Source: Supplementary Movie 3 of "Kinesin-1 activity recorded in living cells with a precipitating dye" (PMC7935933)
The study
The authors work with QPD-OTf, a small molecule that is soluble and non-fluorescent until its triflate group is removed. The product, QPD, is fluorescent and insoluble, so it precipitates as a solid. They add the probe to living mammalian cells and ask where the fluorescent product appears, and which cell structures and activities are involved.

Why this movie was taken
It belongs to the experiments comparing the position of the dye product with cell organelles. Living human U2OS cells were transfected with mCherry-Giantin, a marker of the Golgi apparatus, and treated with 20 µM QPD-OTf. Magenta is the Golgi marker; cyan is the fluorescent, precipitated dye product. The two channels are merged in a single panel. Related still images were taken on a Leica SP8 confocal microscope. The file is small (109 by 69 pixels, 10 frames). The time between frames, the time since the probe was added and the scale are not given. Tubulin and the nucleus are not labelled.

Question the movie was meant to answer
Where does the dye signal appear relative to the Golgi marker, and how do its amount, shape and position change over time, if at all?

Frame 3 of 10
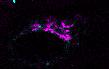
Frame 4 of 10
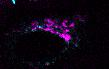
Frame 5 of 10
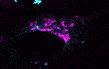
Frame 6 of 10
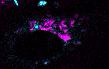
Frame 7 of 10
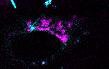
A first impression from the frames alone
One site among many Golgi stacks seeds the followed aster. Frames: a pale spot between Giantin pieces persists, becomes dye-dominated by frame 5 and is the centre of every later fibre. The large Giantin-rich clump at the other end never forms an aster. Inference: Giantin membrane alone is not sufficient. A centrosome lying beside the Golgi, a specialised Golgi patch, or a chance first crystal that drains nearby product could select the site. Background Golgi labelling alone does not explain this restriction.

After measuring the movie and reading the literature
One Golgi spot seeds the whole dye crystal
In the one cell filmed, a single faint spot near one end of the Golgi grows into the star-shaped dye crystal while the brightest Golgi clump does not, but the paper already reports one Golgi focus per cell, and its still images show the focus at other positions in other cells.

The cause of the seed's position cannot be tested in this movie: there is one cell, one plane, and no centrosome, microtubule or kinesin label. Two tests I could run went against a strong reading. A random point weighted by Giantin would lie as far from the brightest clump as the seed does about one time in nine (P = 0.11), and dye signal near the growing crystal does not fall, so draining of product is not supported.

What is seen is clear. A small cyan focus becomes distinct from the grainy Golgi background in frame 3 and brightens in every later frame, from a smoothed peak of 79 to 231, while no other Golgi focus rises. Fibres later radiate from it, converging to within about 0.4-3.5 pixels. The largest Giantin clump, with about 26-33% of the marker, stays flat in the dye channel. The same measurement detects the hub and two other dye bodies in the field. The first reader's observation therefore holds for this plane. 'Notch' is loose: the early seed lies on Giantin of intermediate strength, between brighter pieces. It mostly follows the nearby Golgi piece but slips about three pixels from it.

The paper already states the main point: most interphase cells have one crystal, nucleated at the Golgi, and brefeldin A, which fragments the Golgi, gives several foci. Counting by eye its untreated Giantin-labelled cells with this one, 7 of 7 have one main centre, 6 of 7 at the Golgi, and only this one clearly near a ribbon end with the largest clump empty. In Fig. 4a one hub lies on the main clump, and in Supplementary Fig. 11 the hub is off the main Golgi. Avoidance of the big clump is therefore not a rule.

My preferred account, at about even odds, is a rare first nucleation on or near Golgi membrane followed by growth on that crystal, with the site largely chance. This is inferred. The authors argue against the centrosome with three example cells, using tubulin foci as the marker. Two mitotic cells also have single asters, which fits a central nucleation event without an intact ribbon, although no Golgi label is shown there. Out-of-plane seeds remain possible.

Published hotspots for microtubule nucleation and for vesicle exit at Golgi extremities make a specialised patch a fair but weak lead. What is left as new is one cell's seed position. Mapping first seeds in 3D in many cells against centrosome and exit-site markers, compared with random points on the same Golgi, would decide.

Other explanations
1. Specialised Golgi patch, about 0.13. For: published hotspots for microtubule nucleation and vesicle exit, the latter at Golgi extremities; hub near an end here. Against: about 6 exit hotspots per Golgi but one crystal; end position clear in only 1 of 7 cells; no marker.
2. Centrosome beside the Golgi, about 0.1. For: single juxtanuclear aster; about 3 px slip from adjacent Golgi. Against: the authors say the trigger site does not match the centrosome; Supp. Fig. 10 (3 cells, tubulin focus as marker) shows the tubulin focus apart from the main crystals, though some fibres pass close. BFA multiplies foci.
3. Focal-plane selection, about 0.12: other seeds may be out of plane; the authors mention crystals outside a single Z plane. Cannot be tested here. A display artefact does not explain eight frames of steady growth at one site only.
4. Golgi incidental to a centrally nucleating crystal, about 0.15. For: 2 of 2 mitotic cells in Supp. Fig. 19 have one aster, although mammalian Golgi is normally dispersed in mitosis (established knowledge; no Golgi label there); two dye bodies at the top of Movie 3 have no Giantin beside them (untransfected neighbour or extracellular, cannot tell); Supp. Fig. 11 hub off the main Golgi. Against: in Fig. 4d arrowed centres sit at Golgi fragments, though several fragments merely lie along fibres.

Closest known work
Nearest: PMC7935933 (source, opened): same single Golgi focus, with BFA and centrosome images. Left as new: only the position within the ribbon and the empty largest clump, in 1 cell. PMC5665954 (opened, hotspot passages): RAB6 vesicles leave the Golgi at 6.4 +/- 0.4 hotspots at extremities; similar restricted sites, but several of them and no dye. PMC4639703 (opened, review passages): microtubule nucleation hot spots within a Golgi stack after nocodazole washout; no dye crystals. PMC11001417 (abstract only, not opened): in cellulo protein crystallization is a rare event. Searches for later QPD-OTf work found only the source paper.

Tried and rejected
Duplicate or spliced frames: none identical (mean absolute differences 5.8-11.0). Whole-field drift as the cause of hub motion: hub 8 px, right clump 3 px, left piece 5-6 px. Red bleed-through as the cause of the seed: the right clump is far redder yet its green is flat. Hidden second seed: none with drift correction by either Golgi end. Product depletion near the crystal: tested, not seen. Seed unusually far from the brightest clump: tested, P = 0.11, not unusual. Giantin-free gap: not accepted, seed red exceeds the ring mean in f3-5. General rule that seeds sit at ribbon ends or avoid the big clump: rejected from Fig. 4a and Supp. Fig. 12. Hub positions in figures were judged by eye.

